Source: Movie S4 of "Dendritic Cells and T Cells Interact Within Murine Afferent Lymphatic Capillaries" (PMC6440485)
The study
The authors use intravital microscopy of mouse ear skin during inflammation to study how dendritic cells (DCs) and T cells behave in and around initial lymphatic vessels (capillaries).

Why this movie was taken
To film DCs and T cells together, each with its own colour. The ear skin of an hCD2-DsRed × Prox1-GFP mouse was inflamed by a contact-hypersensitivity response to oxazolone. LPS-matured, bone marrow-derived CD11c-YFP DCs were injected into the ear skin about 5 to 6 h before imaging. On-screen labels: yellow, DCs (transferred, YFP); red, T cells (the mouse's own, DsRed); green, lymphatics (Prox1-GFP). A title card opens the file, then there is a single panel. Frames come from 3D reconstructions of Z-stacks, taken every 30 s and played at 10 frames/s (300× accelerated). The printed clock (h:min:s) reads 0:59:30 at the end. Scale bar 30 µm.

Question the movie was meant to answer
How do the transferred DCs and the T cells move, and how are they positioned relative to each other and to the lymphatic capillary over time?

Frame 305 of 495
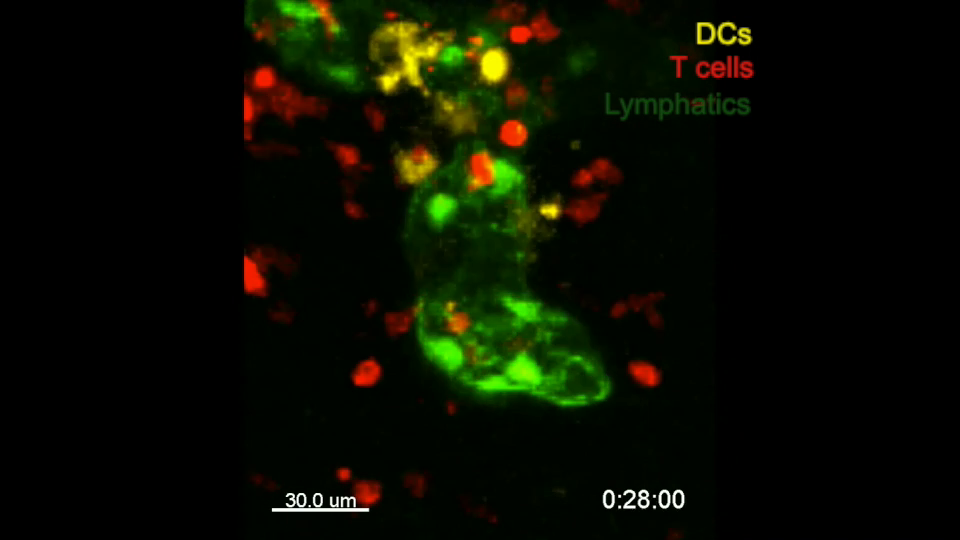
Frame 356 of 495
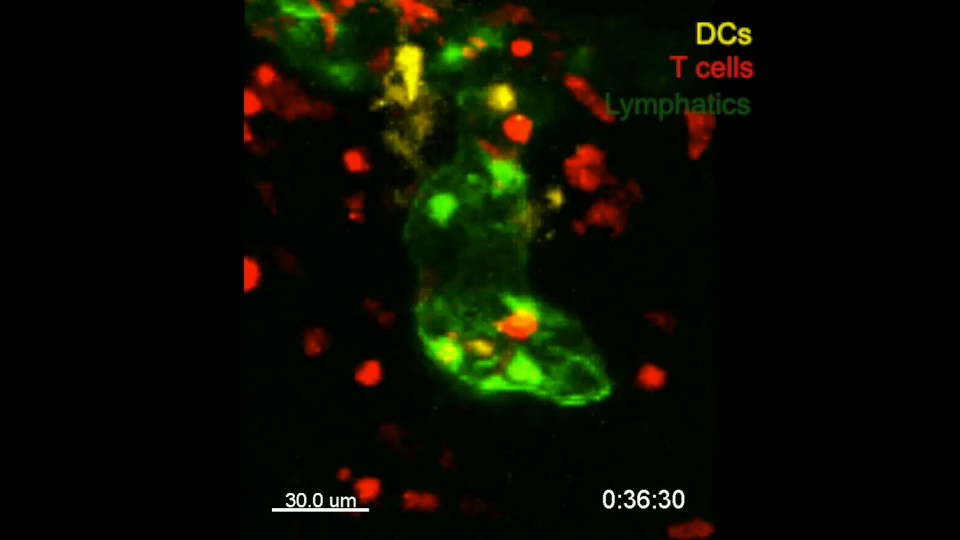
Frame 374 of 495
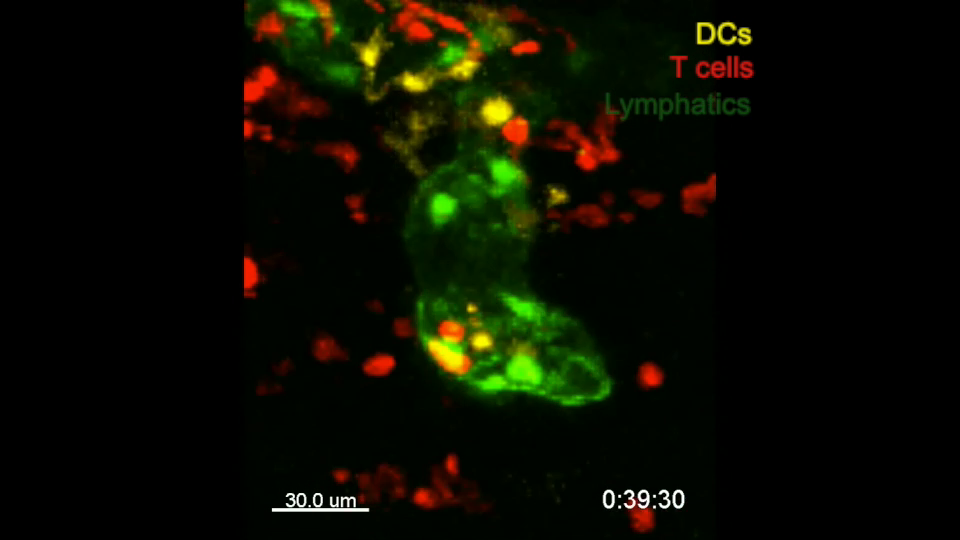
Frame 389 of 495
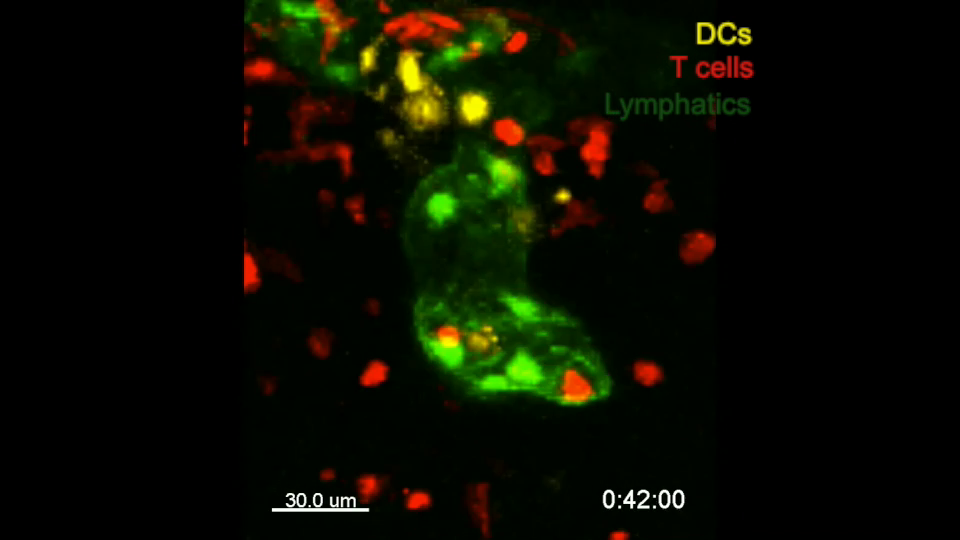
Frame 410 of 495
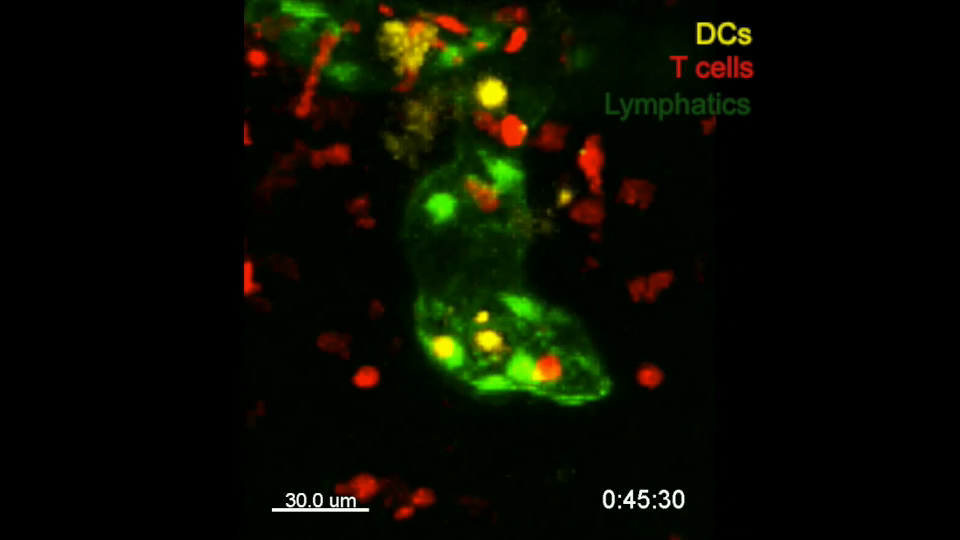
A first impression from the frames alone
The stationary T cell appears to carry a small YFP-positive speck after repeated DC contact. Seen: a speck about 1-2 µm wide sits on or at the edge of this T cell in many late frames (25:00-28:00, 45:30, 50:00, 56:00), at different points of its rim. Earlier the large DC lay against this cell for about 10 min, and the rounded DC touched it again later. Established: T cells can take membrane from antigen-presenting cells (trogocytosis). Inference: the speck may be DC material left on the T cell, evidence of true membrane contact that projection alone cannot give. A dim YFP patch already overlapped the cell's edge at 0:00, so transfer may predate the movie, or the speck may be debris at another depth.

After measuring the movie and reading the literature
A skin T cell with a dendritic-cell-coloured speck
In one film of inflamed mouse ear skin, one nearly stationary T cell has a tiny fleck the colour of the injected dendritic cells on it in the first frames and for most of the hour; because a fleck is there before the filmed dendritic-cell contact, that contact is not shown to have put it there.

Two limits come first. The film is a projection, so depth and molecular identity cannot be tested. And this is one T cell in one movie.

The round, nearly stationary T cell beside the neck of the lymphatic sac does have a small yellow speck. With a dark surround, 72 of 89 detections of this cell pass a threshold that 12 of 703 detections of other T cells in the movie pass. Where the speck pokes out past the red outline it has the yellow of the DC channel, though blur from the cell was not subtracted. Three movies without YFP DCs show no persistent yellow speck; their few hits are mostly one cell on a vessel edge.

The speck probably belongs to the cell. From 12 to 38 min its steps correlate with the cell's (r=0.48, permutation range about ±0.2), while one free speck about 17 µm away gives 0.05. Against this, the correlation is not significant at 45-60 min (r=0.19), when the speck has moved from upper right to lower left of the cell.

The proposed sequence is not supported. A speck is on the upper rim at 0:00, 0:30 and 1:00, before the large DC visibly reaches the cell at about 1:30. It cannot be followed beneath the DC and is unclear at 11:00-12:30, then is visible in roughly the same sector. It is likely the same speck, but replacement by a new one is not excluded, and a later rise in brightness was not tested. The speck therefore cannot serve as proof of membrane contact in the filmed encounter.

Loose DC-coloured material is also present. One speck is uncovered as the large DC retracts at 0:30-1:30 and stays nearby until another T cell meets it from about 36 min. Whether the DC shed or merely hid it is not shown, and that T cell is not shown to carry it away. Debris sticking to the focal cell is, by inference, at least as likely as trogocytosis.

The paper text and the figures opened (2, 4, S1) do not report this; Movie S4 is cited for intralymphatic interactions. Figures 1, 3 and S2-S4 were not opened as images. T cells acquiring DC membrane in vivo is known, for example in spleen (PMC5501581). What remains is one probable example in inflamed skin, route unknown. Single z planes and DC membrane markers on sorted ear T cells would decide.

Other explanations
1) Filmed contact left the speck (first reader's sequence), 0.10: against, a speck is there at 0:00-1:00. For, the speck is unclear at 11:00-12:30, so the later one could be new, and there is an untested late rise in brightness.
2) Trogocytosis from an earlier DC, 0.20: a dim YFP patch overlaps the cell's left edge at 0:00. Not separable from debris here.
3) Shed DC debris stuck to or taken up by the cell, 0.38: for, a free speck exists; against, the second cell is not seen to carry its speck off.
4) Unattached material at another depth, 0.12: against, co-movement at 12-38 min and persistence on a 7.5 µm cell; for, no z planes and no significant coupling at 45-60 min.
5) Autofluorescent granule in an unusual DsRed+ cell, 0.13: would also look yellow; no spectral test. Against, not seen as a persistent speck in S2, S3, S5. Simple DsRed bleed-through is unlikely since other T cells lack it; red brightness is display-saturated, so true DsRed level was not matched.
6) Prox1-GFP fragment, 0.07: GFP and YFP share the 488 nm line and GFP+ phagocytes are reported; off-cell colour is yellow rather than green, with red blur uncorrected.
7) Compression or repeated frames: excluded by 120 distinct time points.

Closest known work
Nearest, opened in passages: PMC5501581. Two-photon imaging of mouse spleen; antigen-specific DsRed CD8 T cells stably bound to antigen-bearing DCs acquire DC membrane fragments and MHC-II. Same: T cells bearing labelled DC material in vivo. Differs: spleen, cognate cells, markers tested on sorted cells. What is left as new here: one unproven example in inflamed skin, next to a lymphatic, with a speck present before the filmed contact.
Opened in passages: PMC3575485, CD8 T cells acquire MHC-II from CD11c+ DCs in vitro and in vivo, by flow cytometry. PMC8151334, review of T-cell trogocytosis. PMC2726631, label from implanted stromal cells taken up by host macrophages, the debris caution. PMC8161367, afferent-lymphatic review, passages returned do not mention it.
Not opened, abstracts only: PMC3852262, PMC9057587.

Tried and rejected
First appearance after DC contact: rejected, a speck is present at 0:00-1:00. Unbroken tracking through the contact: not achieved; masked by the DC and unclear at 11:00-12:30. Brightness jump at contact: none seen, late rise untested. Frame drift as the cause of co-movement: not supported by the one free-speck control (r=0.05), whose depth is unknown and whose window (3-34 min) differs. Mask-limited tracker: replaced, since it could create false coupling (a check step correlations not relied on). A second T cell's speck: not counted as a repeat, because it is a pre-existing free speck the cell reaches and is not shown to carry away. Tracker's 100% detection: not used as evidence, no speck-free null was run.

